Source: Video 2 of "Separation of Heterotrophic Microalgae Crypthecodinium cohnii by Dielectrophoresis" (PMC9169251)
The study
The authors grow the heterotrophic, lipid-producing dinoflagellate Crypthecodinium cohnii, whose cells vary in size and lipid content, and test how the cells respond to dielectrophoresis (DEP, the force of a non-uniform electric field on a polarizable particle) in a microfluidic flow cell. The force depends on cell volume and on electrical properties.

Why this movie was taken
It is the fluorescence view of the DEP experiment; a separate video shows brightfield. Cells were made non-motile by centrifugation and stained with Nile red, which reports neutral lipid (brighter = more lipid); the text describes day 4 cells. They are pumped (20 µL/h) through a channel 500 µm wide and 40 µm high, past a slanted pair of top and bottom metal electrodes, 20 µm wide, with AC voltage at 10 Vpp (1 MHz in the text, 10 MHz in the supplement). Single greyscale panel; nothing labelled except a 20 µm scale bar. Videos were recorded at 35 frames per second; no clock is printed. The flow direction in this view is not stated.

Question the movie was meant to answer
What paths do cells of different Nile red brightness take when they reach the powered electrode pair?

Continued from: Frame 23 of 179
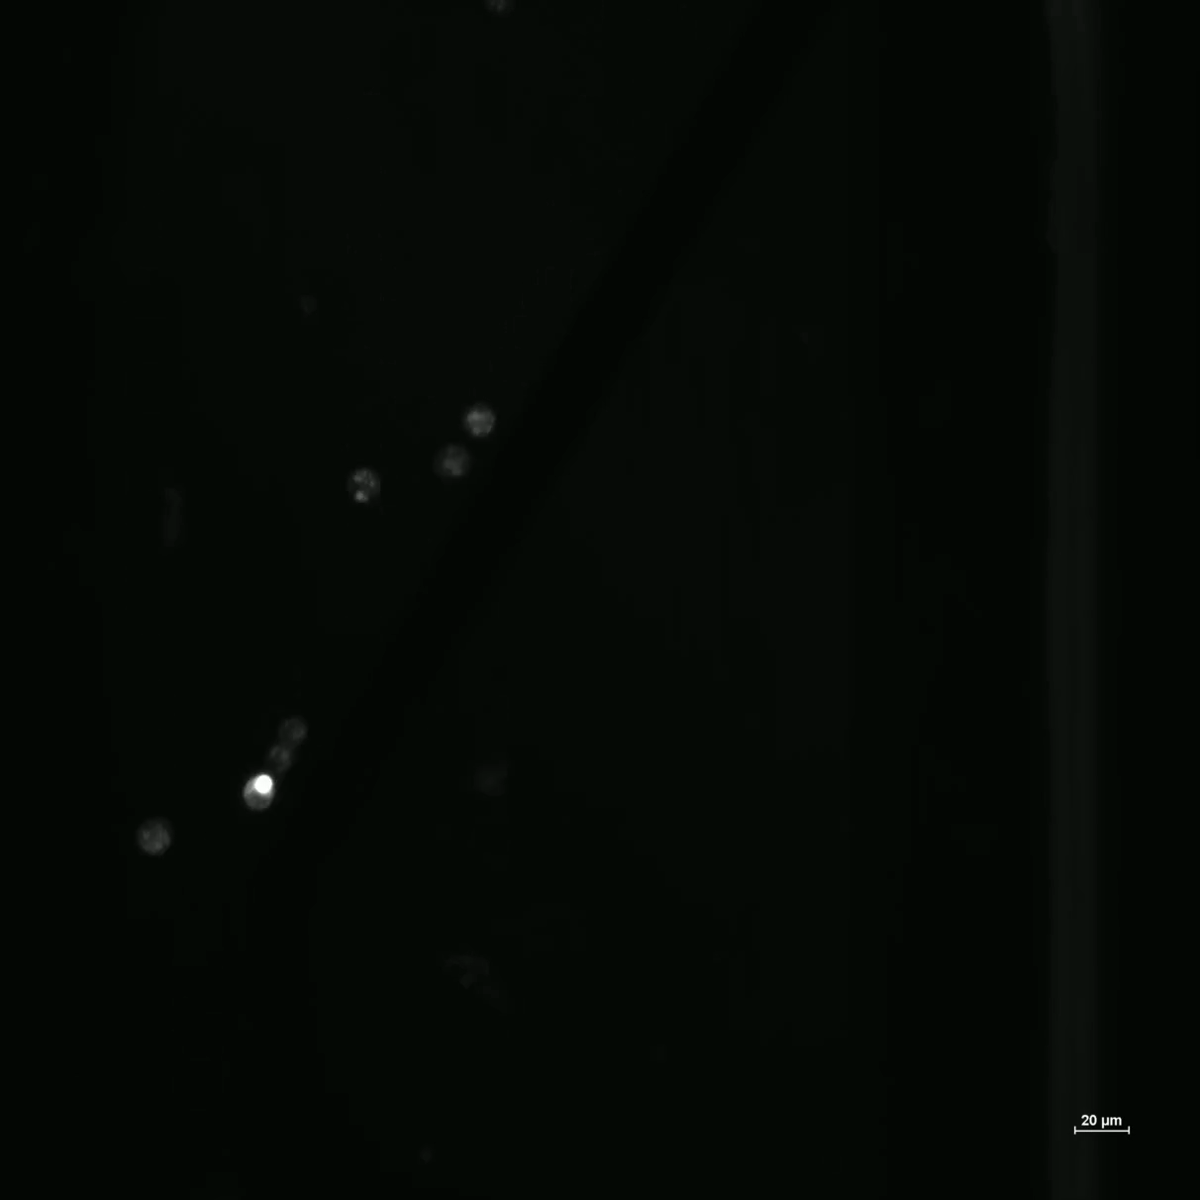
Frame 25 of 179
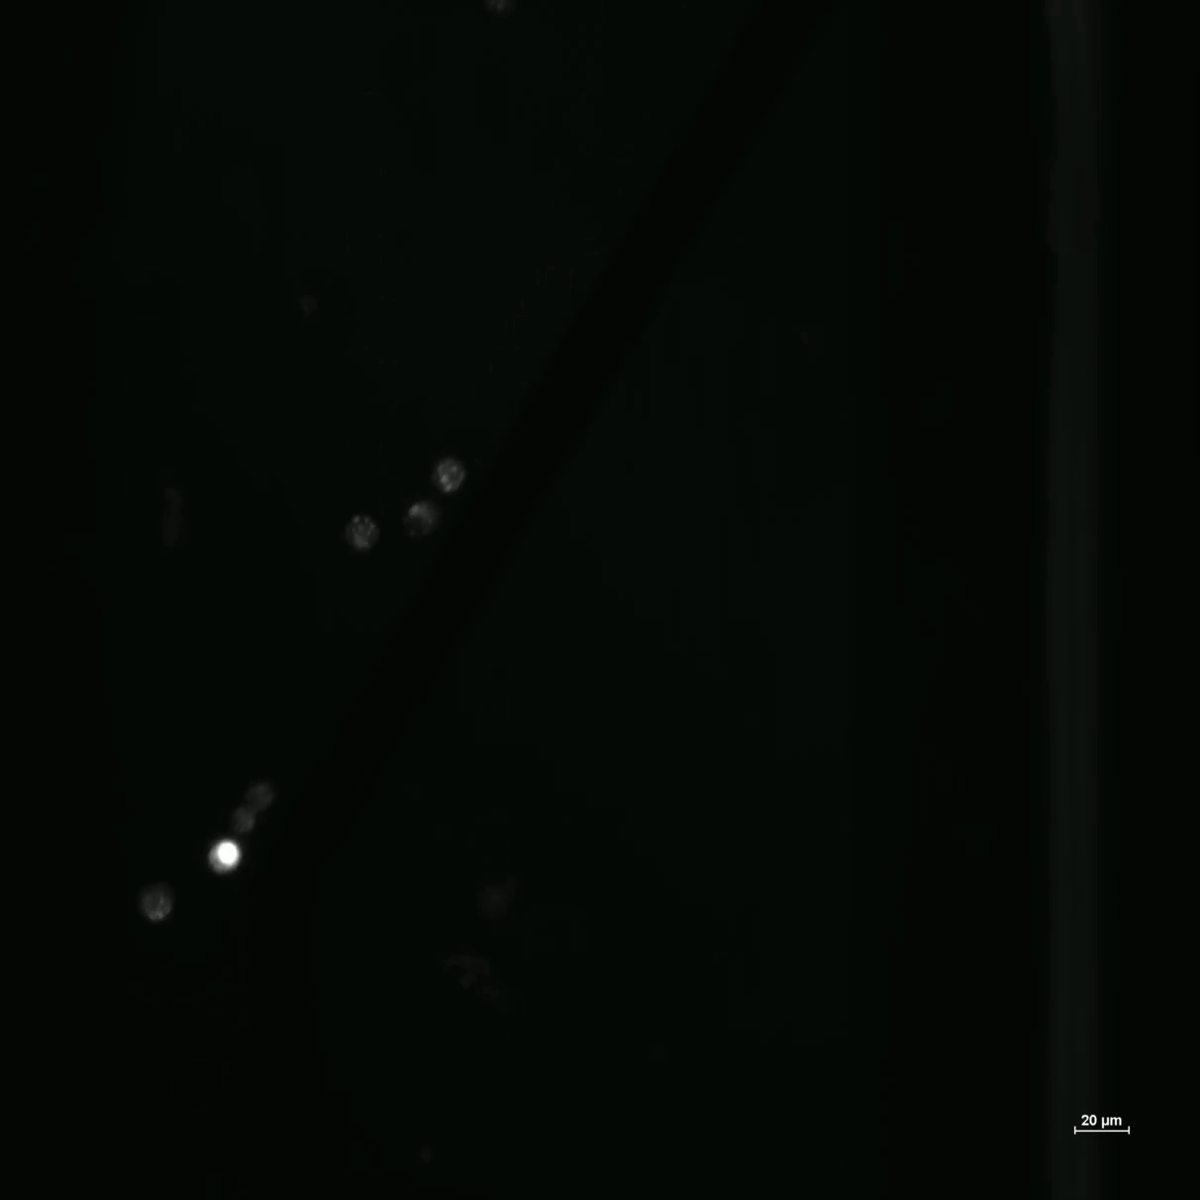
The electrodes keep steering the lipid-rich cell and the attached pair along the lane, where they travel like a three-cell chain. They cover about 27 µm in 57 ms at 27–28° to the flow, up from roughly 21–23 µm per 57 ms, with unchanged spacing. Adhesion or induced-dipole attraction could couple them, but so could simply sharing a lane. The lipid-rich cell nears the end of the slant, where dim cells sped up earlier, but it has not yet turned straight downstream.

The faint cell beyond the electrodes runs on almost straight at about 43 µm per 57 ms, strengthening the case that it crossed. Slow free cells look sharp, while this fast one is badly blurred, so it probably rides at a different height, nearer mid-channel, where drag is strong. Its summed Nile red signal is only about a fifth to a third of that of the dim single cells in the lane, so it probably holds little stained lipid or is small, although the blur keeps this uncertain.

The two upstream dim cells slide 21–23 µm and close on a free cell that moves 16–17 µm straight, still outside effective repulsion.

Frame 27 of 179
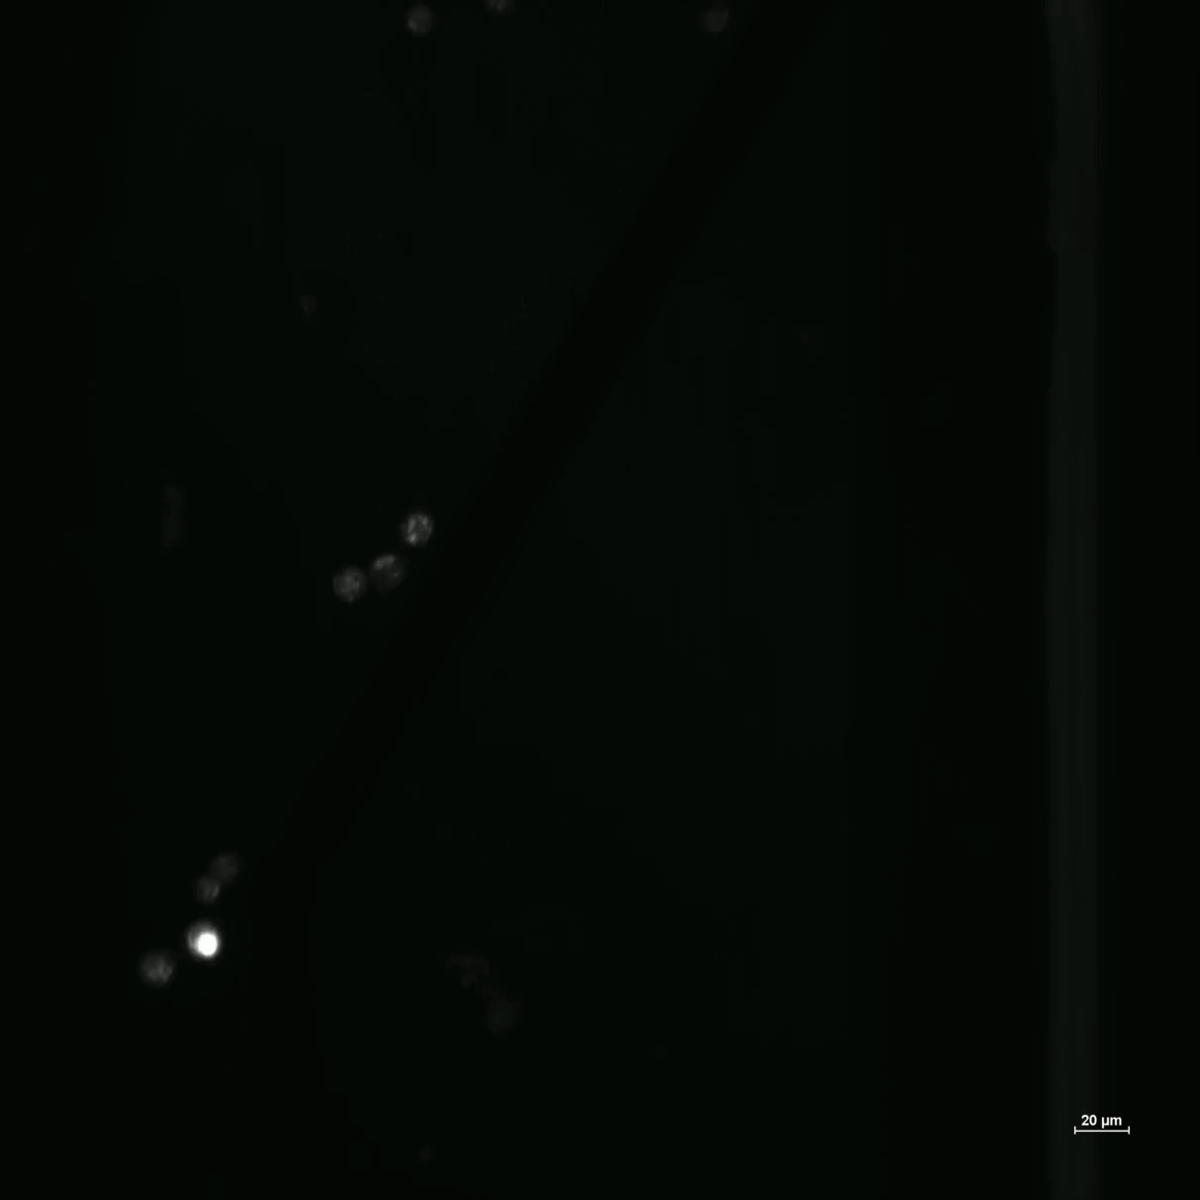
The electrodes are releasing the lipid-rich cell. Its path turns from about 29° to 14° from the flow and it speeds up to about 32 µm in 57 ms, much as dim cells did at the end of the slant. A large lipid store therefore does not prevent this release.

The attached pair is still sliding at about 27° and covers 29 µm, so its gap to the lipid-rich cell widens by about 4 µm. That argues against adhesion and weakens my earlier suggestion of induced-dipole attraction; they were more likely just sharing a lane. The lipid-rich cell instead closes on a dim, undeflected cell flowing straight at 24 µm.

Upstream, the formerly free cell now bends about 13° as a neighbour sliding along the edge comes almost into contact. It is probably entering stronger field, though the neighbour could be pushing fluid against it. The faint cell beyond the electrodes continues straight at about 43 µm. Two dim, blurred cells enter upstream, one close to the electrode edge.

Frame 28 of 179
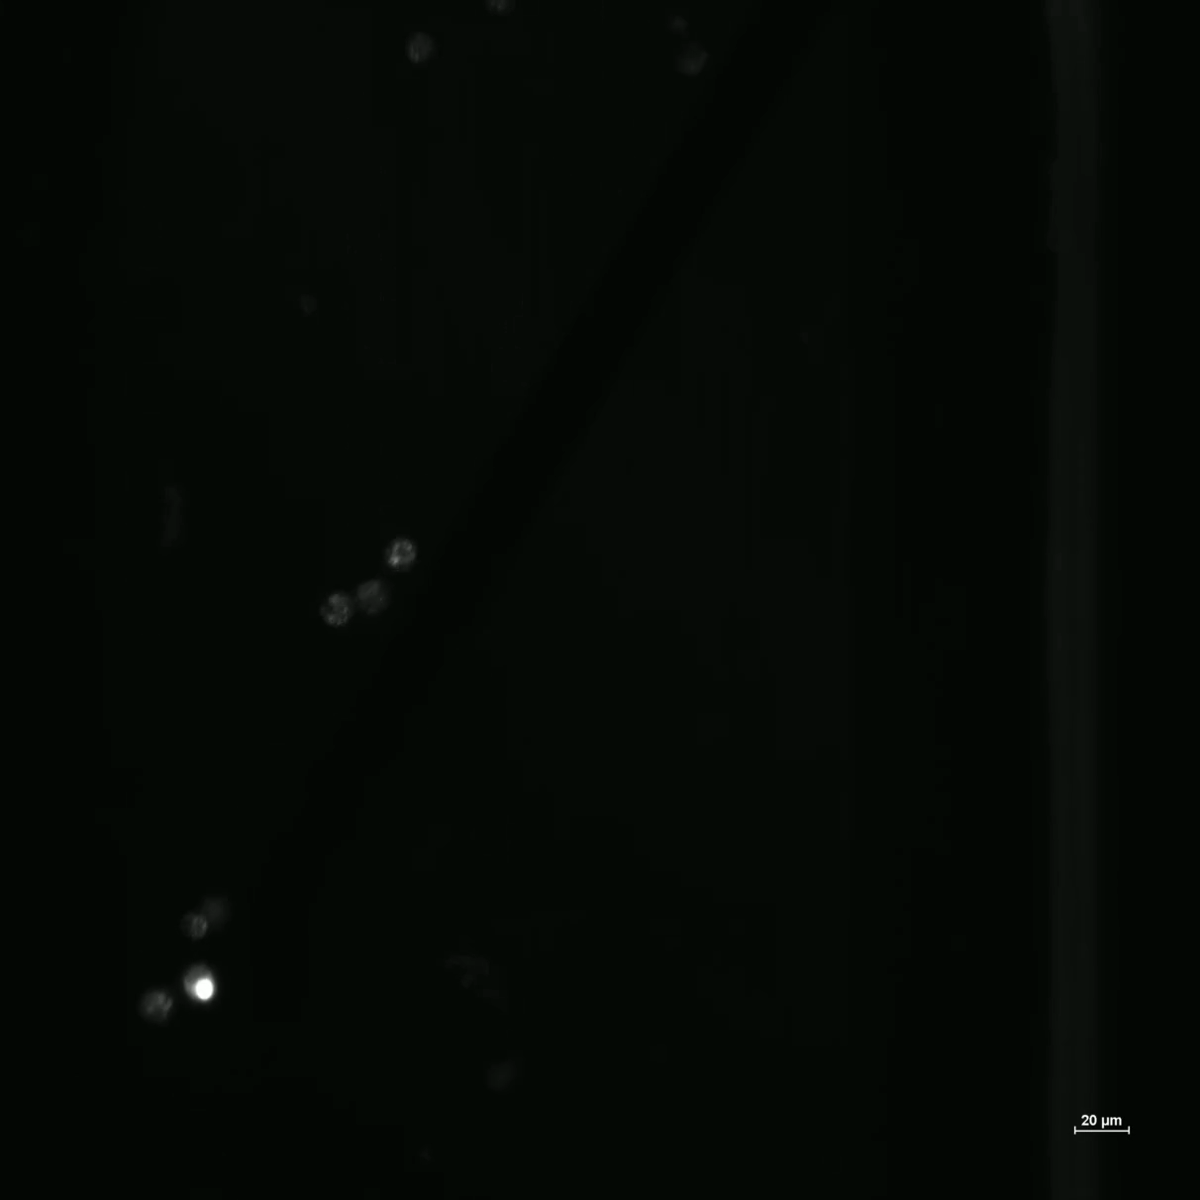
The electrodes are now letting the attached pair go as well. Its path swings from about 27° to 15° from the flow and it covers about 15 µm in 29 ms, while the lipid-rich cell just ahead, now only about 6° off the flow, covers about 16 µm. The lipid-rich cell and the dimmer pair therefore follow the same release sequence, set by where the slant ends rather than by Nile red brightness. The pair's rear cell dims and blurs as the pair turns, so it is probably tipping out of focus.

Upstream, the formerly free cell turns abruptly from about 13° to 28°, nearly parallel to its two neighbours, all moving about 11 µm. The nearest neighbour almost touches it, so displaced fluid or contact may be adding to the field's push.

A dim, blurred newcomer already slides along the edge at about 29°, covering 17 µm. Like the faint cell that probably crossed, it is fast and close to the electrode, so it can test whether speed favours escape.

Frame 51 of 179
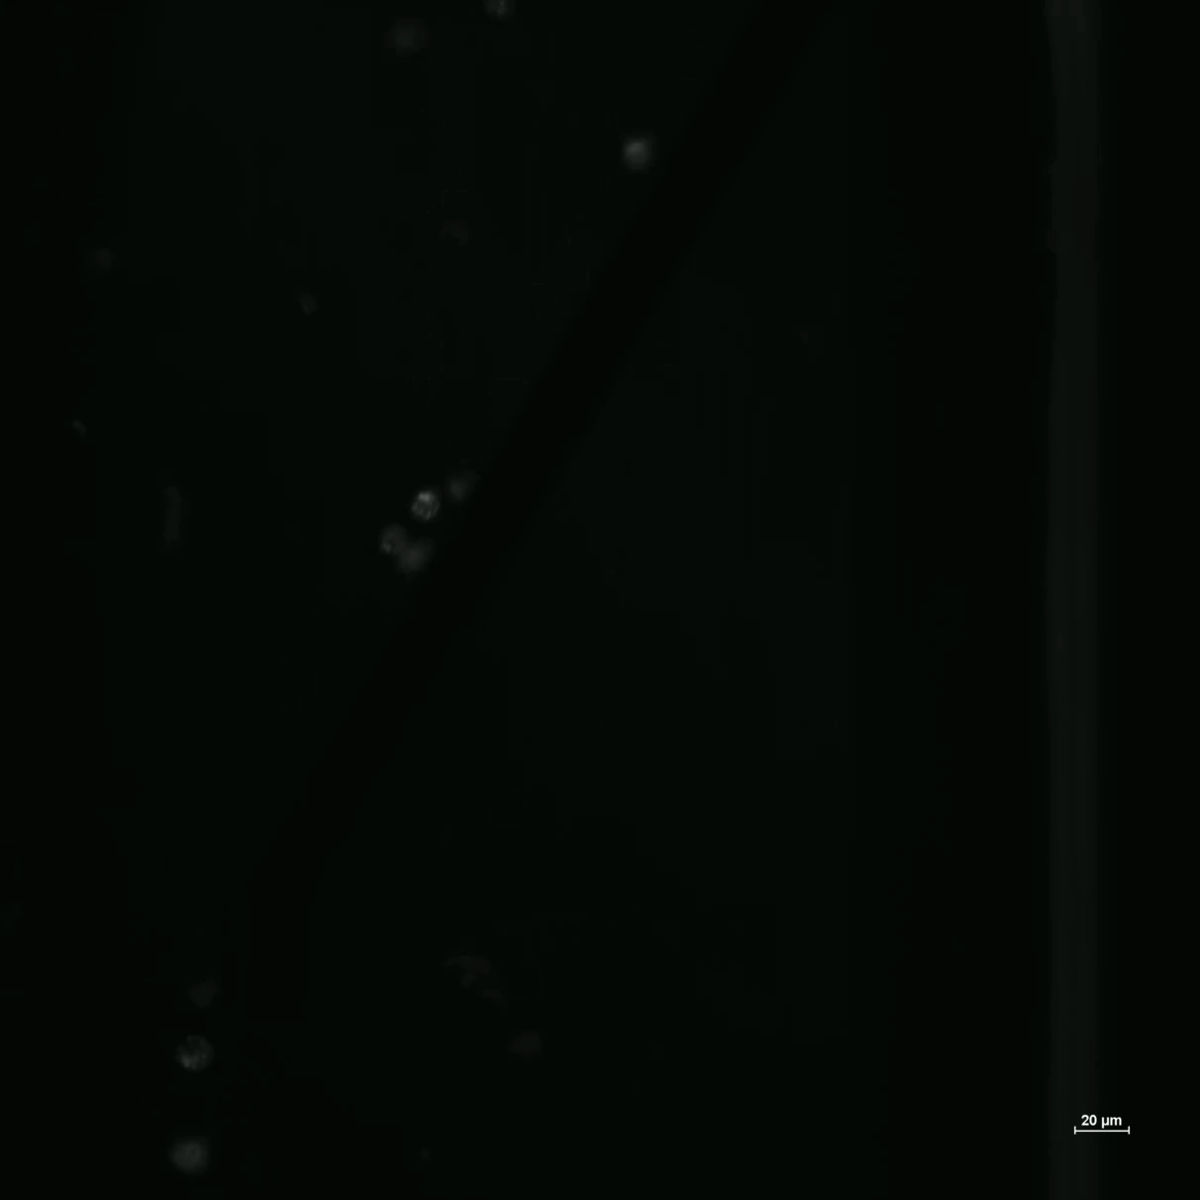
The lipid-rich cell and the attached pair left downstream without crossing, so for this cell a large store did not abolish repulsion. The remaining cells are all fairly dim, leaving no strong lipid contrast to compare.

The fast, dim newcomer answers the speed test only in part: it slid the whole slant at roughly 35 µm per 57 ms, stayed on the upstream side and was then released downstream. Two other faint cells, however, travelled beyond the electrode at about 42–43 µm per 57 ms. One had approached the edge almost straight, disappeared at the metal and reappeared downstream, strengthening the case for leakage. Both give a quarter or less of an ordinary sliding cell's summed Nile red signal, but so does the newcomer that was held. Neither speed nor faintness alone decides escape, then; small size, weak polarization or height in the channel could tip the balance.

The three-cell group stayed close along the slant, then broke up after release, which argues against firm adhesion between the cells. Two move on, while the third slows and comes to rest just past the end of the electrode, holding its place in the last three frames; it is probably caught on a channel surface. Meanwhile, faster edge-sliding cells catch slower ones upstream, assembling a new four-cell cluster in the lane.

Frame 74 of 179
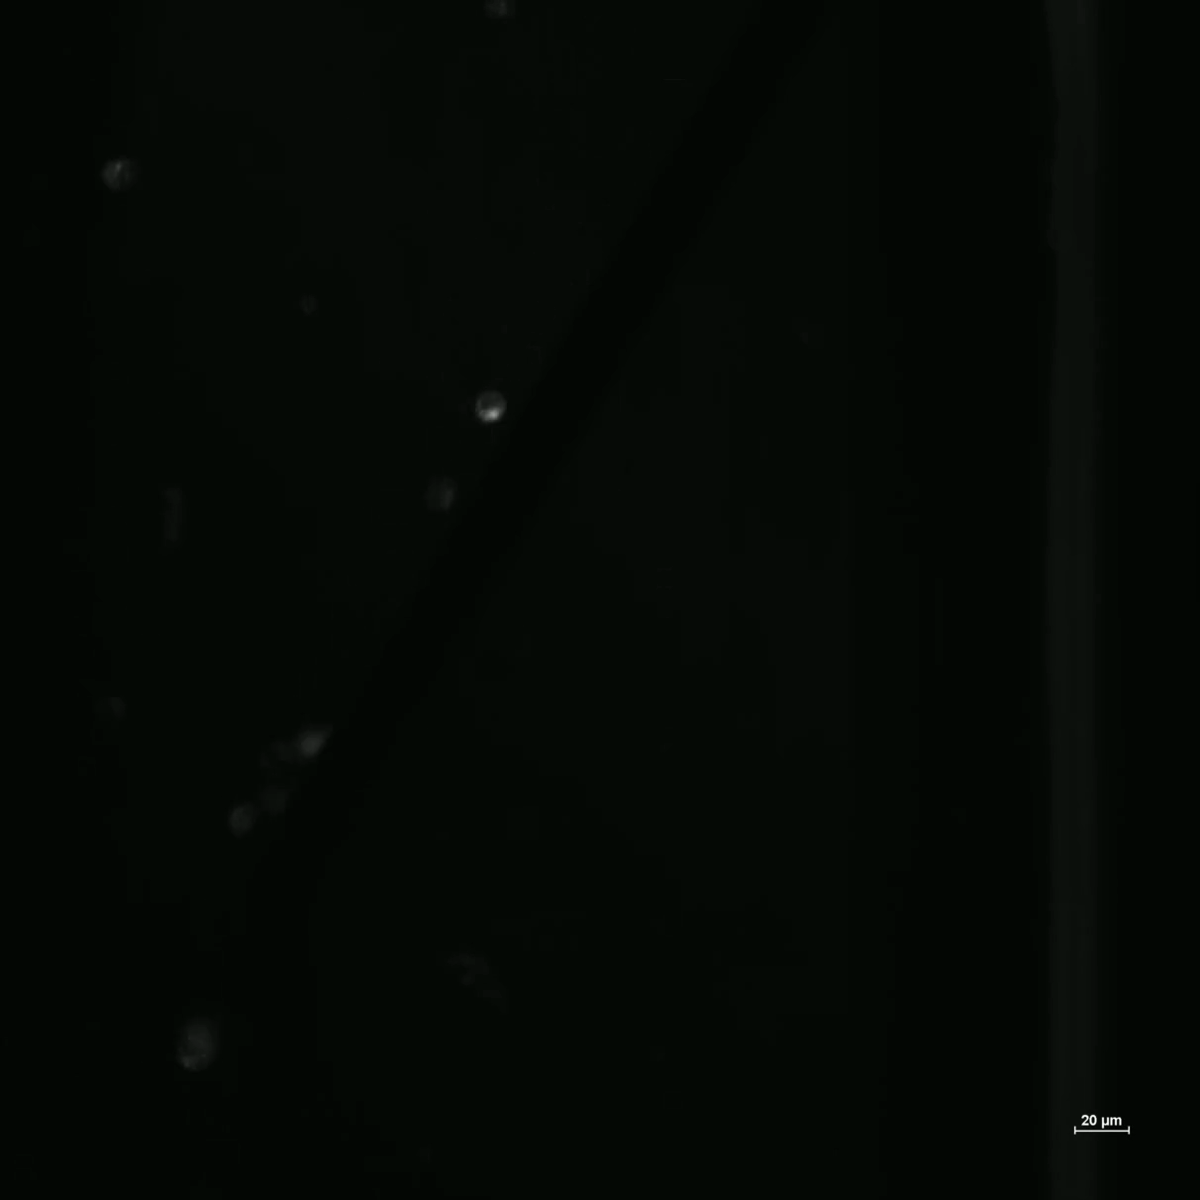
A second lipid-rich cell now tests the electrodes and is deflected, as the first was. It carries a bright, tumbling globule and travels nearly straight at about 15 µm per 57 ms until, nearing the edge, it turns to almost 30° from the flow and quickens to about 19–21 µm. A dim neighbour closer to the edge turned earlier, to about 30°, and pulls ahead at 26–27 µm. A brighter, streaked cell slides fastest, about 36–40 µm. Position still explains the order better than lipid content; the streak may be motion blur.

The four-cell cluster strings out into a file and is released, so it was a passing encounter, not firm adhesion. Two more faint cells run beyond the electrode at about 40–44 µm per 57 ms. Each lines up with a faint cell that had approached the metal almost straight, so leakage continues and here involves cells that were barely turned.

The cell that stopped just past the slant stays put throughout. Released cells pass across it without stopping, so they probably travel at a different height from the surface that holds it.

